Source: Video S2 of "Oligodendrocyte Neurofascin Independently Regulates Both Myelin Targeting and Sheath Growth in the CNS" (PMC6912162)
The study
The authors ask how single oligodendrocytes choose targets and make myelin in the living central nervous system, and whether the cell adhesion molecule Neurofascin B has a part in it.

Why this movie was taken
It is a control for animals depleted of Neurofascin B by morpholino. The embryo, Tg(sox10:KalTA4, UAS:mEGFP), was injected with a standard control morpholino. Membrane-tethered GFP (shown in grey) outlines oligodendrocytes; axons and neuronal cell bodies are not labelled. Single panel, lateral view of the spinal cord, anterior left, dorsal up; confocal z-stacks (20x), shown as projections. Imaging starts at about 2.5 days post-fertilization, one stack every 10 min; the printed clock runs from 00:00 to 14:30 (read as h:min). Neighbouring labelled cells may enter the field. No scale bar is seen in the frames supplied.

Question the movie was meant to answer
What do the processes of an oligodendrocyte do over these hours, and how does the cell's shape change?

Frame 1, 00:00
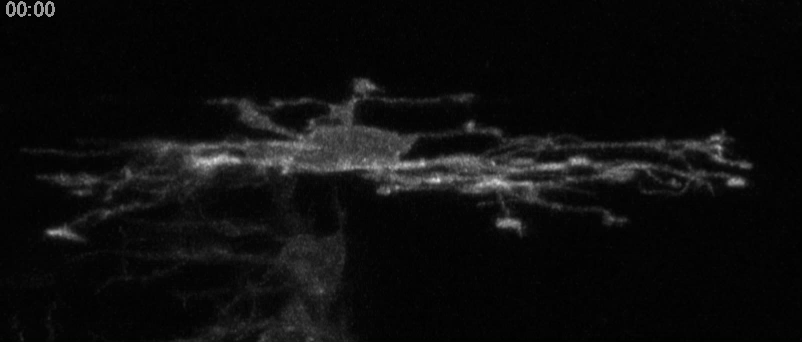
An oligodendrocyte, the cell that myelinates axons in the central nervous system, is exploring the spinal cord. From work in other zebrafish, such cells send out many actin-rich processes that sample axons, retract most contacts and convert some into sheaths, largely within a few hours. Each sheath then lengthens along its axon as membrane wraps around it. Neurofascin B, an adhesion molecule, might help a process recognize or hold the right axon; in this control embryo it should be present, so the movie should give the normal behaviour against which the depleted cells are judged.

At the start the cell is already highly branched and polarized along the body axis. From its elongated soma, bundles of processes run both anteriorly and posteriorly, probably following unlabelled longitudinal axons, while a few branches reach dorsally and ventrally. Some processes end in fine, forked tips, as expected of exploring ones. Others carry thicker, brighter stretches, and one thin ventral stalk ends in a short bar parallel to the tract, probably a nascent sheath. Membrane GFP also brightens where processes overlap, so wrapping is not proven. A dimmer sox10-lineage cell lies ventrally, and its branches may mingle with the anterior arbor. One frame cannot show which contacts will last.

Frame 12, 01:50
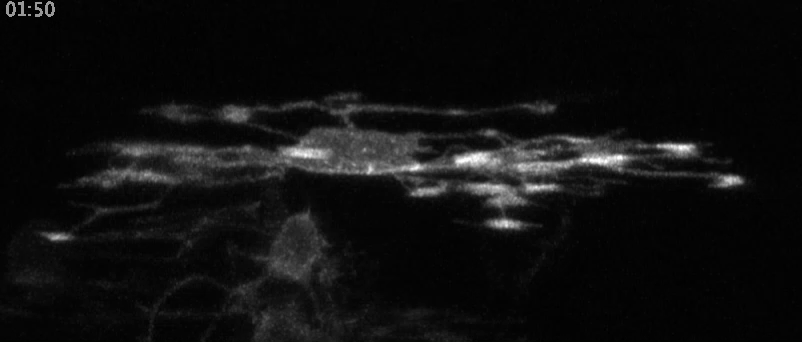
The oligodendrocyte is still sorting its contacts, but more of its membrane is now gathering into short segments aligned with the tract. Along the posterior arbor, diffuse, forked branches give way to several bright spindles on thin stalks, and another bar appears across the anterior soma, probably a process lying over it in projection. These look like early sheaths, in which membrane spreads along and around an axon, though stacked processes could look similar.

Selection is uneven. A posterior-ventral branch withdraws within about 40 minutes, while the ventral stalked bar noted earlier survives: it shrinks almost to a point at 00:30, recovers, and by 01:50 sends fine extensions from both ends, as if probing along one axon. The far anterior-ventral contact also holds. Dorsally, a bright swelling on the posterior arm at 00:40-01:00 slides back with the retracting tip and is gone by 01:20, after which the arm extends farther than before. This is probably a failed ensheathment; in other zebrafish, oligodendrocytes often wrap and unwrap the same axon several times (PMC10198724). Stable adhesion probably separates kept from lost contacts, but this control alone cannot assign that role to Neurofascin B.

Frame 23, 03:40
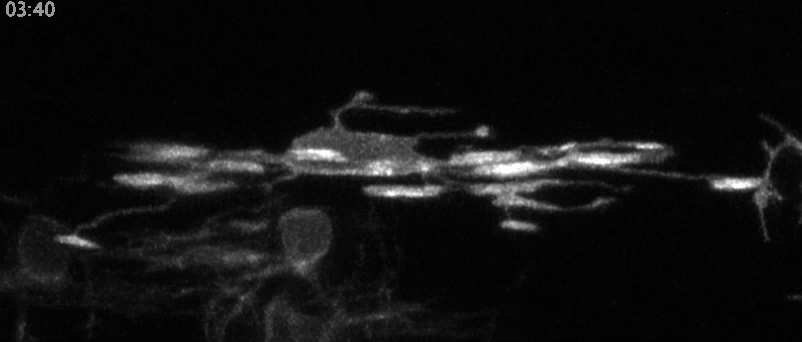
The oligodendrocyte is pruning exploratory branches while concentrating membrane in contacts it keeps. Dorsally it makes repeated attempts that all fail: a spindle on the posterior arm at 02:00-02:10 shrinks to a knob and is gone by 03:20, one on the anterior arm at 02:20 fades within 10 minutes as that arm withdraws to a stub by about 03:00, and one on a parallel branch at 03:10 collapses to a knob by 03:30. An early membrane swelling therefore does not guarantee a sheath, and this cell seems to retry where it has already failed, although unlabelled axons leave open whether it is the same axon. A nearby forked process likewise collapses to a thin stalk with a rounded tip, consistent with retraction.

Near the tract, diffuse branches on both sides of the soma resolve into more discrete, aligned segments, probably nascent sheaths. One just ventral to the posterior soma shortens around 02:40, then lengthens mostly anteriorly. The ventral stalked bar and far anterior contact persist without sustained growth, so survival and extension may be controlled separately.

From about 03:00, branches of another labelled cell enter posteriorly and reach the far posterior segment in projection. Actual contact, or competition for the axon, is unproven.

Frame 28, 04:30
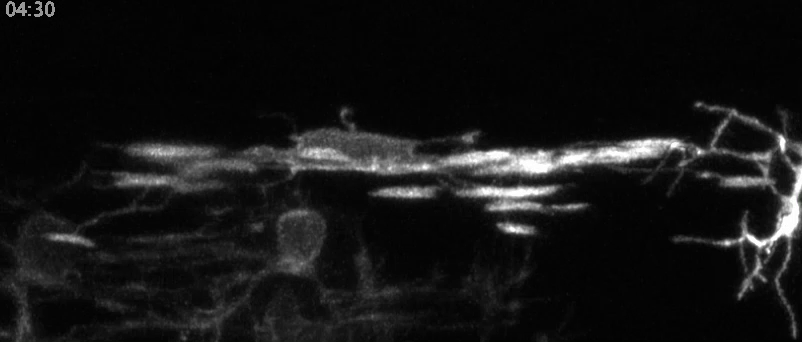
The oligodendrocyte is trading exploration for consolidation. The posterior arm of its dorsal branch shortens from 03:50 and is gone by 04:10, leaving a small knobbed stump. In the posterior-ventral arbor, looping and forked processes collapse by about 04:00. What remains resolves by 04:30 into separate bars parallel to the tract, two of them longer posteriorly. Probably membrane is being committed to chosen axons as early sheaths, though wrapping remains unproven. The stalked ventral bar and far anterior contact still persist with little net growth.

The neighbouring cell shows the contrasting, exploratory state. Its bright, branched arbor advances anteriorly, while individual branches appear and vanish between successive 10-minute stacks, as expected of an oligodendrocyte precursor or newly differentiating cell sampling its surroundings. By 04:30 its branches overlap the end of the main posterior bundle. The far posterior segment survives repeated crossings, somewhat dimmer at the end, so proximity to this neighbour has not caused its loss.

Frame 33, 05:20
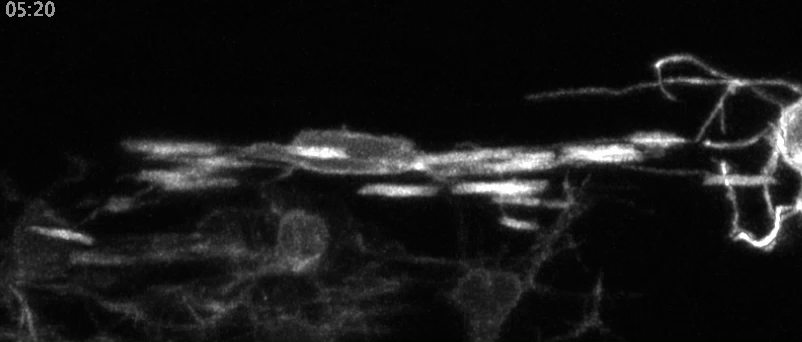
The oligodendrocyte has now nearly finished giving up exploratory branches. Its dorsal stump shrinks stepwise and is gone by 05:20, as is the fine process along the dorsal posterior soma. The remaining membrane sits mostly in tract-aligned segments, and the posterior bundle resolves into discrete spindles. The far anterior contact, which had only fluctuated in length, extends anteriorly from about 05:00, while the outermost piece of the third posterior-ventral bar shortens and dims. Kept contacts therefore still grow or shrink individually, probably set by local conditions on each axon. A thin stalk links the far posterior segment to this cell's bundle, and the segment persists despite its neighbour's branches.

That neighbour moves in: its soma enters posteriorly, suggesting a migrating precursor. One of its branches swings ventrally and extends by 04:50, then collapses to a knob beside the bundle's tip by 05:10; another shoots anteriorly, dorsal to the bundle, by 05:20. Repulsion by the established arbor is possible, but routine sampling would look alike. A dimmer cell's soma also rises ventrally, its branches reaching the shortening bar.

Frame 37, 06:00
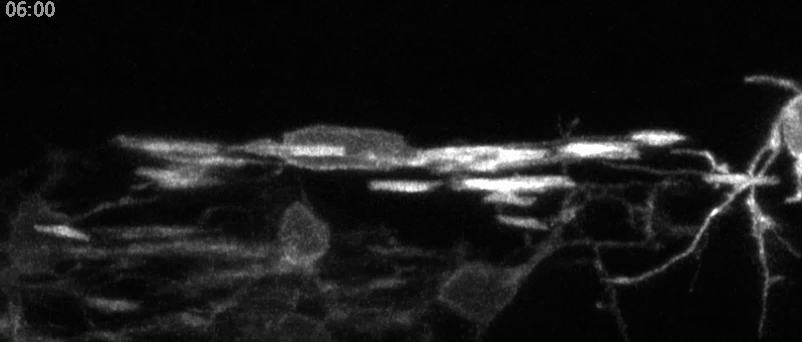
The oligodendrocyte is now adjusting individual contacts rather than exploring. Of the two bright bars ventral to the posterior soma, the nearer shortens from its anterior end while the next lengthens posteriorly by 06:00. The posterior tip of the bundle resolves into a discrete spindle, probably a separate nascent sheath. The failing outer piece of the posterior-ventral bars is gone by 05:50, as the dimmer ventral cell's branches pass its former place; whether they hastened its loss cannot be told. The piece nearer the soma remains, and the stalked ventral bar below it is slightly longer. The far anterior contact stops advancing.

The posterior neighbour redirects its search within tens of minutes. Its long dorsal-anterior branch retracts stepwise, and another that crosses the bundle's tip at 05:30 is gone from there by 05:40. Meanwhile its processes converge on the far posterior segment and fan out ventrally, as if using that axon or sheath as a foothold, though projection could superimpose them. The stalked segment holds its length, favouring firm attachment. Dimmer ventral cells also extend fine branches, one dorsally toward the oligodendrocyte's soma.

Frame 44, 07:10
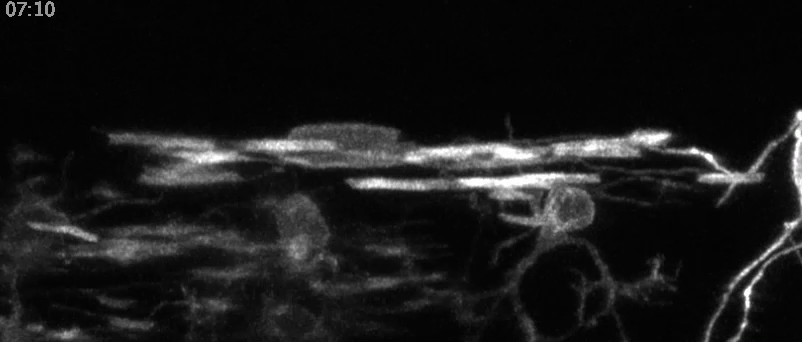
The oligodendrocyte keeps its selected contacts and is now extending some of them. The nearer bar ventral to its posterior soma reverses its shortening: it grows anteriorly from about 06:40 and also reaches the next bar, which itself lengthens posteriorly. Earlier shortening was thus not the start of withdrawal. The bars may be sheaths meeting on one axon, or lie on neighbouring axons superimposed in projection. The far posterior segment stays nearly constant in length.

The dimmer ventral cell migrates dorsally, as a precursor would. By 06:20 its soma stretches into the leading process; by 06:40 it has rounded up beside the posterior-ventral bars with a trailing process behind, then settles and puts out ventral branches. Cytoskeletal forces probably pull the nucleus forward; stopping there could reflect local adhesion or crowding. The stalked ventral bar keeps its place next to the arriving soma, though its posterior end is hard to separate from the new cell.

The bright posterior neighbour drops its long ventral branches by 06:20, while its soma shifts ventrally and sends out new ones. Its process past the far segment reaches the bundle's tip and persists, arguing against simple repulsion by the established arbor.

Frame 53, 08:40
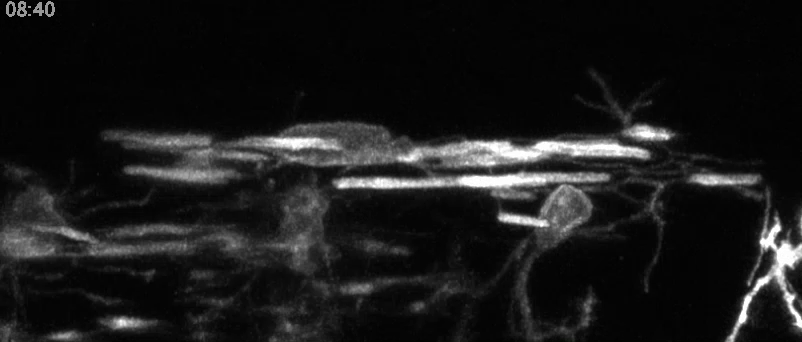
The oligodendrocyte is consolidating its chosen segments while neighbouring cells keep sampling around them. The two bars that met ventral to its posterior soma lengthen slightly at both outer ends, and its anterior-ventral segment also extends anteriorly as diffuse membrane around it clears. Probably membrane is being added along axons already held. The short bar beside the settled ventral cell is the stalked contact this oligodendrocyte has held since the start; it sharpens and begins to lengthen by 08:40, so a contact that stalls for hours can still mature. The far posterior segment lengthens until about 08:00, then partly shortens, so a stable contact can still adjust its ends.

The bright posterior neighbour lets go: its process leaves the bundle's tip by 07:20 and is gone by 07:40. The persistence noted earlier was thus brief and weak evidence against repulsion. Its soma leaves the field by 08:00, while the far segment remains, so that segment does not depend on this contact. By 08:40 the neighbour is sending new branches back up toward the segment's posterior end.

The ventral cell withdraws its posterior-ventral arm by 08:00, keeping one thick ventral process. Fine, dim branches of uncertain origin probe ventrally, then fork dorsally past the bundle by 08:40.

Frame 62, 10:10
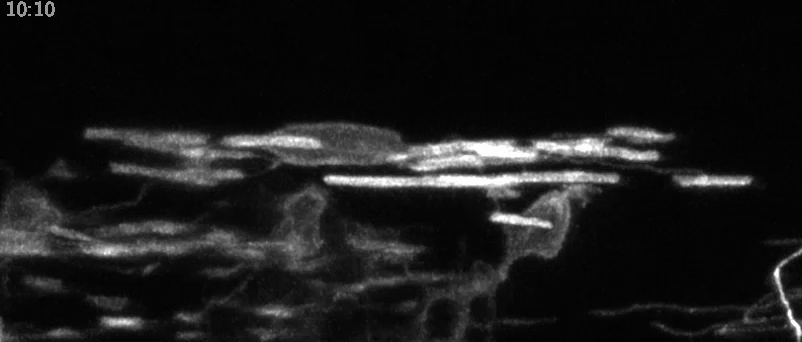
The oligodendrocyte is still enlarging the segments it has kept, while transient sampling around them dies away. The joined ventral bars lengthen about equally at both outer ends, the foremost anterior bar begins a steady anterior advance from about 09:00, and the dorsal spindle at the bundle's tip lengthens by 10:10. The middle of the joined bars is now brighter than either end, so the two probably overlap side by side on neighbouring axons instead of fusing end to end on one. The far posterior segment keeps its length but shifts toward them: its anterior end advances while its posterior end draws back slightly, so the two ends are probably regulated separately.

The faint branches of uncertain origin are short-lived. Their long ventral arm is gone by 09:00 and the dorsal fork by 09:10; two then run posteriorly past the far segment before withdrawing by 10:00. That leaves a thin stalk from the bundle to the segment, strengthening the case that this oligodendrocyte owns it.

The ventral cell had paused rather than settled: its soma elongates and shifts anterior-ventrally, then sends a short dorsal-posterior protrusion toward the joined bars by 10:00. The stalked bar beside it barely moves, as expected if anchored to an axon. The bright posterior neighbour raises a branch past the far segment at 08:50, withdraws it within 10 minutes, then loses branches stepwise.

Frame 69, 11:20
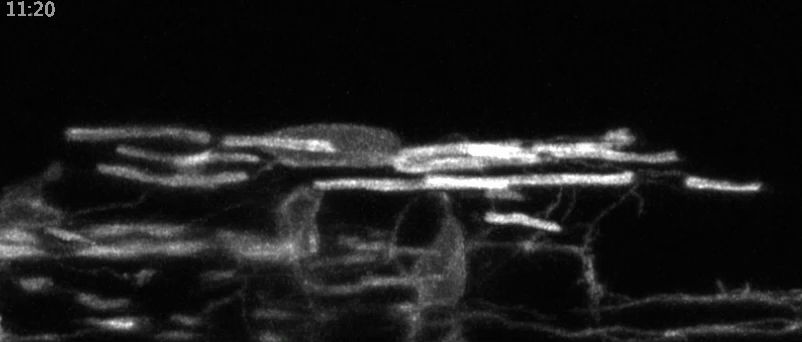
The oligodendrocyte is still extending most of the segments it kept, but it gives up ground at one. Its foremost anterior segment advances anteriorly and the anterior bundle separates into three distinct bars, while the overlapping ventral pair lengthens at both outer ends. The pair's bright middle now has sharp borders, and its anterior border advances, as if the posterior bar were extending alongside its partner. The dorsal spindle at the posterior bundle's tip, which had just lengthened, collapses to a knob by 11:00, so even late growth does not secure a contact.

The ventral cell's soma leaves the short stalked bar, moving anterior-ventrally by 10:30 with a bright, ragged spot at its posterior side that is gone by 10:40. This may be membrane bunched in a retracting protrusion, or debris or another cell. The bar stays, lengthens slightly and again shows its stalk to the oligodendrocyte's posterior arbor, so it never depended on its visitor.

The bright posterior process has left view by 11:00. The ventral cell then resumes sampling: by 10:50 it sends a long, straight process posteriorly, which forks from 11:00 and whose branches reach the ventral pair by 11:20.

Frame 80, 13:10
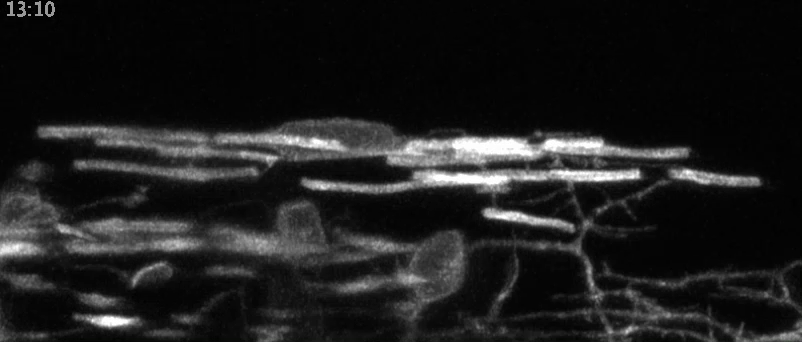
The oligodendrocyte has almost stopped exploring and is extending the segments it kept. All three distinct anterior bars advance anteriorly, the foremost most, and the ventral pair lengthens slightly at its outer ends. From 12:40 the pair's anterior bar bows ventrally, clearly separate from the blunt anterior end of its partner: these are two overlapping segments, probably on neighbouring axons. The short stalked bar grows posteriorly, and the far posterior segment extends its anterior end toward the ventral pair while its posterior end holds. Probably added membrane is spreading along axons, with each end regulated separately. Not every survivor grows: the far anterior contact, still on its stalk, has shrunk by 12:00 to about half its length at 07:30. The failed dorsal spindle's knob lasts until about 12:20, then shrinks away.

The ventral cell withdraws its dorsal protrusion by 11:40 and rounds up by 12:00. Its forked posterior process fans dorsally across the ventral pair by 12:20, looping and retracting, while branches multiply ventrally; another cell may contribute there. This cell seems to be shifting from migration to sampling axons, while the oligodendrocyte's segments persist amid its branches.

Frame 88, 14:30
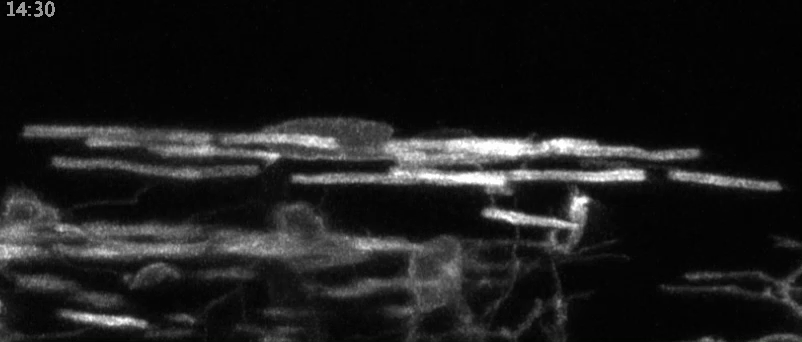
The oligodendrocyte ends the movie still extending the segments it kept, with almost no exploratory branches. The foremost and ventralmost anterior bars advance most, the short stalked bar and the posterior bundle's tip grow posteriorly, and the overlapping ventral pair lengthens slightly. The far posterior segment grows only at its posterior end. Its gap from the ventral pair stays near one-fifth of a soma length from 13:20 onward, and a narrower gap between the foremost anterior bar and the bar over the soma also stays open. Ends that stop short of each other while others grow suggest a local limit, as at a future node, but shared axons are unproven. The cell has gone from a branched explorer to a few tract-aligned bars, probably sheaths.

The ventral cell's sampling stays unstable. Its branch toward the posterior gap is gone by 13:40 and its ventral trunk shortens to a stub by 14:00. Its dorsal branch thickens and brightens across the ventral pair by 14:20, then within 10 minutes shortens into a bright hook beside the short bar, probably membrane bunched by retraction, though a brief wrapping attempt is possible. A separate forked arbor posteriorly reaches toward this hub by 13:50 and withdraws by 14:30, supporting the earlier suspicion of another contributing cell.

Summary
An oligodendrocyte samples axons with many processes, withdraws most and converts a few into lengthening, probably myelinating segments. At 00:00 this cell was highly branched along the body axis. Its dorsal branches swelled and collapsed several times before 03:30, like the repeated, mostly failed ensheathments seen in other zebrafish (PMC10198724). By 04:30 most branches had retracted and its membrane lay in tract-aligned bars; the last dorsal stump was gone by 05:20. Two bars ventral to its soma met by 07:10, then overlapped side by side, probably on neighbouring axons. Anterior bars advanced mainly from about 09:00. Growth was uneven: a short stalked bar present from the start grew only after about 08:40, the far anterior contact halved, and one dorsal spindle failed around 11:00. Probably adhesion stabilizes a contact first, then added membrane spreads along the axon and around it. Neurofascin B could act at the first step, or at segment ends, since glial Neurofascin B localizes to zebrafish paranodes (PMC6805957), but this control cannot show either. Neighbouring cells migrated, probed and retracted throughout, while dim ventral branches also gave way to aligned bars. Without labelled axons, wrapping is inferred from shape.

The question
Over 14.5 hours, the oligodendrocyte's processes first explore, then are selectively retracted, and most survivors become smooth, longitudinal segments that lengthen. The cell changes from a spiky, forked arbor (00:00) through a cluster of short bars (04:30) to a few long bars joined to a smooth-edged soma (14:30). Most pruning is over by about 05:20; extension dominates from 07:10, as the 10:10 and 14:30 frames show.

The movie answers the descriptive question clearly for this cell. It answers target choice only partly, because axons and neuronal cell bodies are unlabelled. It says nothing alone about Neurofascin B, which needs comparison with many depleted cells.

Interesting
1. Segments approach end to end, then stop. The gap between the ventral pair and the far posterior segment narrows from more than one soma length (05:20) to about one-fifth (13:20), then holds to 14:30 while the far segment grows at its other end. A narrower gap between two anterior bars also stays open. These could become nodes. Confidence in the arrest is high, in shared axons low to moderate. Labelling axons and nodal sodium channels, then imaging longer, would test this.

2. Survival and growth seem separable. The stalked ventral bar stalled for hours before growing, the far anterior contact shrank but persisted, and the dorsal spindle grew by 10:10 yet was a knob by 11:00. Confidence in the behaviour is high, in separate controls low. Imaging axonal calcium or vesicle release while tracking each segment end could identify local signals.

3. Most held segments withstand neighbours' sampling. Branches crossed the ventral pair repeatedly, and one ended as a bright hook at 14:30, without displacing it. Occupied axon may offer little free surface, but depth separation could explain this; confidence is low. Two-colour, high-resolution imaging and ablation of the established oligodendrocyte would show whether neighbours then claim the axon.

